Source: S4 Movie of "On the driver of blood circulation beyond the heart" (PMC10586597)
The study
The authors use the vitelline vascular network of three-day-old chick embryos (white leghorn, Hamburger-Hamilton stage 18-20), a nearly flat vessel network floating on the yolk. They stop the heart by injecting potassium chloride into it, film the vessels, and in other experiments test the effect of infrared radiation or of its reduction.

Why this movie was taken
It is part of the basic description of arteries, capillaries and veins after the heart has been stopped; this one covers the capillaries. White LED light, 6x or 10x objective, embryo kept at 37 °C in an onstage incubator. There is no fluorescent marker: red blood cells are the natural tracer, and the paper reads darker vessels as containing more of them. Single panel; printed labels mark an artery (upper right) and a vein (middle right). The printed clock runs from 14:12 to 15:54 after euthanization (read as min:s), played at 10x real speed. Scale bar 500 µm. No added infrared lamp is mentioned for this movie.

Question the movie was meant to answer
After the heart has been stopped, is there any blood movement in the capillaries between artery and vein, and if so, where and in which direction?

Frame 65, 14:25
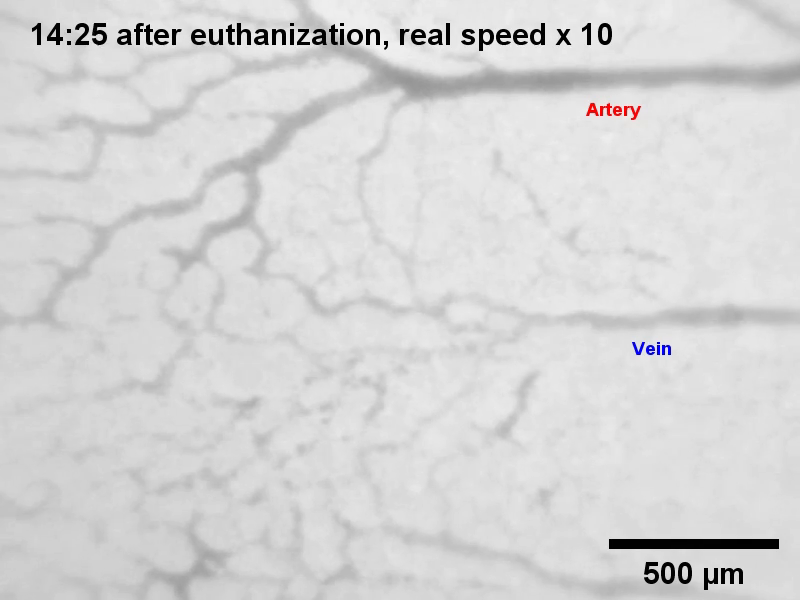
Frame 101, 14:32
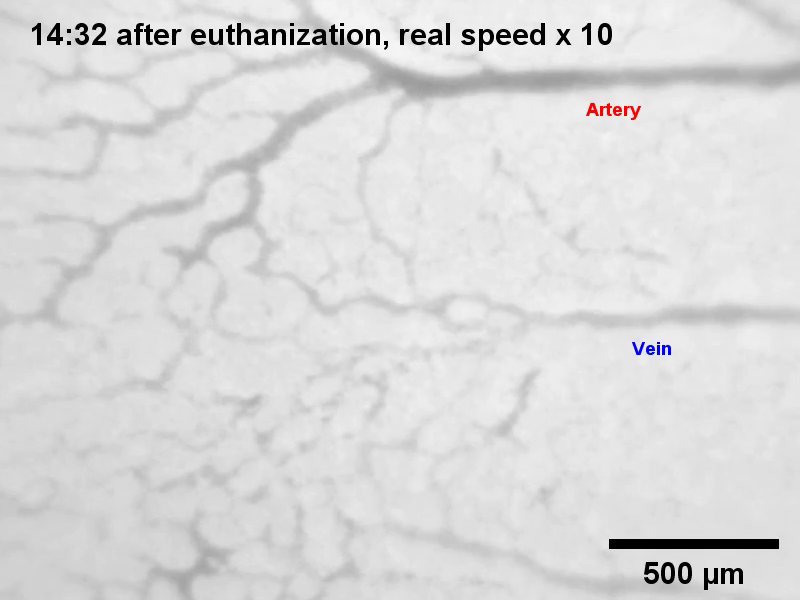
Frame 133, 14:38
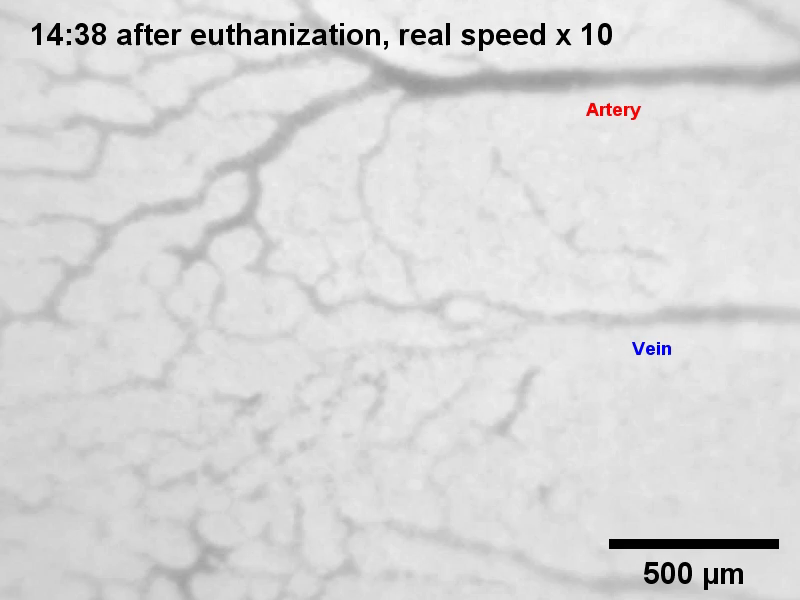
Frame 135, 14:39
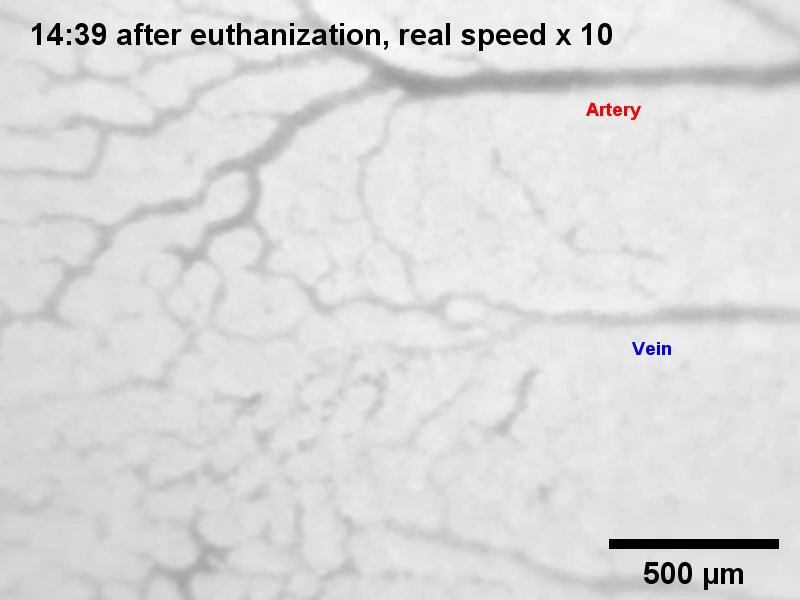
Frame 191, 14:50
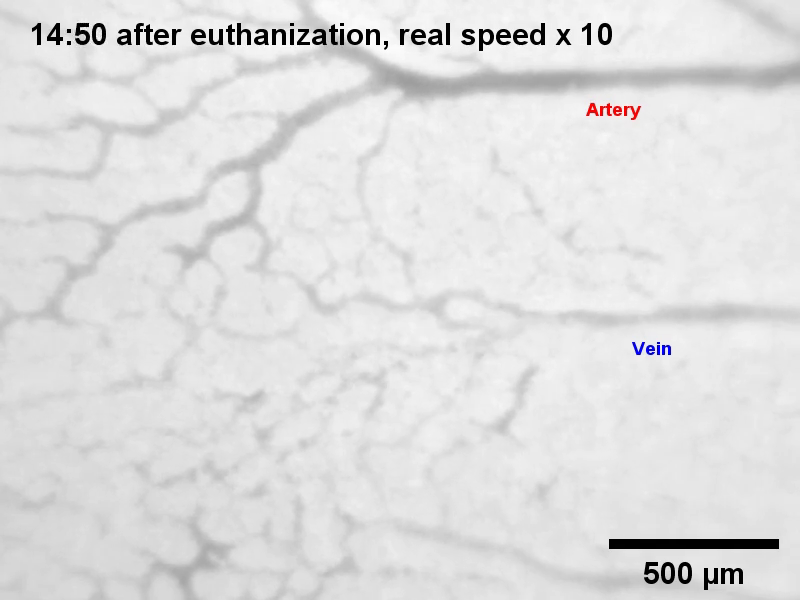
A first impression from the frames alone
The vein's outflow speed holds while the artery's inflow slows about threefold. By the tracked speeds, arterial blood slows from about 14 to 5 µm/s while the vein stays at about 40-50 µm/s, and neither vessel visibly changes calibre. Blood volume must balance, so if speed reflects flow, part of the venous outflow must come from volume released inside the bed, such as emptying side branches, shortening vessels, closing mesh or fluid entering from tissue. Alternatively, less arterial blood now goes to unseen branches. A simple passive run-down through one series path should slow both ends together. The red-cell content of the vein falls by about 35% (part of it optical), which would also fit added plasma. The movie does not choose between these, but a near-constant venous speed more than 15 minutes after cardiac arrest is unexplained.

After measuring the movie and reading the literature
Side arteries reverse while a vein keeps flowing
Fifteen minutes after one chick embryo's heart was stopped, blood in the main artery slowed by more than half while a vein slowed only slightly, as two side arteries stopped and ran backwards and two vessels joining artery to vein doubled in speed.

The first reader saw the main artery slow about threefold while the vein held its speed. In the one embryo and one movie available, the mismatch is real, but its description needs correction and its cause is only partly resolved.

Limits first. The measured vessels do not close the balance. Late trunk flow plus returning branches supply about 15 volume units against 36 in the vein, and 95 red-cell units against 134. The followed side branches explain about 36% of the trunk's lost red-cell flux; other branches leave under the printed text. Calibres are blur-limited, and there is no plasma or pressure measurement. So volume released inside the bed, or plasma entering it, as the reader suggested, is not excluded.

What is seen: the estimator passes shuffled and synthetic controls. The trunk slows from 9.2 to 3.8 µm/s. The vein is not constant: 39, up to 48, down to 31, then about 35 µm/s, with 7 µm/s disagreement between its halves. Its stream narrows from 40 to 36 µm, though one segment does not narrow. Corrected for calibre, vein flow falls 29%, against 64% in the artery.

After removing tissue motion, I followed further branches. Two of two side arteries running to the left stop at about frames 267-305 (15:07-15:13) and then run backwards at about 2-3 µm/s. The upper one is clear near the trunk; its far part barely reverses. The lower one is weak, and its far half turns only at the end. The left limb keeps its direction and ends at its starting speed. Two of two vessels joining artery to vein double (feeder 12.6 to 25.0, shunt 14.0 to 30.4 µm/s), while a third inflow fades. Limb and shunt red-cell flux together is steady (70 to 67). Hence the trunk slows mainly through branches other than the path to this vein, which is what redistribution predicts.

The sheet also loses 12% of its area by frame 456. This could release blood at a useful rate, but that is inference; S3 is only a weak comparison.

The source reports continuing venous flow, early arterial reversal, narrowing and emptying of arteries, and cites this movie for normal direction (Fig 3). I did not find the late reversal, faster connectors or sheet contraction there; some supplements remained unopened. Searches found nothing closer.

Most likely, this is passive redistribution in a draining network, probably the main cause (55%). Cause of the reversal: untested.

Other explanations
(1) Falling vein calibre hides a falling flow: volume -29%, red cells -39%, against trunk -64%. Partial contributor; 15% as the full account.
(2) Volume squeezed out by sheet contraction (12% area). An effective 10 µm blood layer would yield about 5x10^4 µm³/s, the size of the vein's flow, but that thickness is assumed, vessels may thicken instead, contraction is steady while speeds change most at frames 250-380, and magnification drift is not fully excluded. It would fill the gap in (b) above. Contributor 40%. Untested.
(3) Plasma entering from tissue: connector optical density falls by about half as speed doubles (feeder 4.5 to 2.4, shunt 1.8 to 0.8) with cell flux nearly constant (shunt 24 to 26), and volume supply falls short of the vein. This is what added plasma predicts; plasma skimming at branches predicts the same dilution. 25%; not excluded.
(4) Unseen inflow from vessels outside the field or under the labels: certain to exist; cannot be measured here.
(5) Tracking or drift artefact: null, synthetic and registration controls; 3%.
(6) The source authors' vessel-surface pump: untested here.

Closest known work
Nearest, opened: PMC10586597 (source). Same: blood runs artery to vein without a heartbeat, arterial branches can run backwards early after arrest, stream thins. Left as new: late reversal of 2 side arteries after normal-direction flow in this movie, doubling of 2 connectors, and sheet contraction, all in one embryo.
PMC12495131 (opened): pigs after arrest; arterial and venous pressures need not settle to one value. Same idea of slow volume shift; differs in species, reflexes, no branch flow.
PMC2866318 (opened): chick vitelline artery ligation; passages returned show no branch reversal.
Not opened, search openings only: PMC12644377, PMC5018186, PMC9128096 (filling pressure), PMC6750893, PMC5114676 (uneven red-cell sharing at branches). Older postmortem-flow papers cited by the source were not opened.

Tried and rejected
Kymographs in checks sampled lines 50 px off the vessels (coordinate error); an apparent reversal of the left limb there was bogus and vanished in a check. Counting 'ul1' and 'top' as two vessels, used in my first draft (91 of 127 units), is withdrawn: near-identical speeds suggest one vessel; their overlap was not checked. Traces 'botL' and 'lv' gave mixed signs and no conclusion. Drift in a check was contaminated by fixed labels. S3's contraction (about -3% area in about 9 min) rests on poor tracking (correlation about 0.7-0.8, residual 2.6 px), along x only, so it is a weak comparison. S5 scenes change too often for strain. S1 and S2 show single veins.

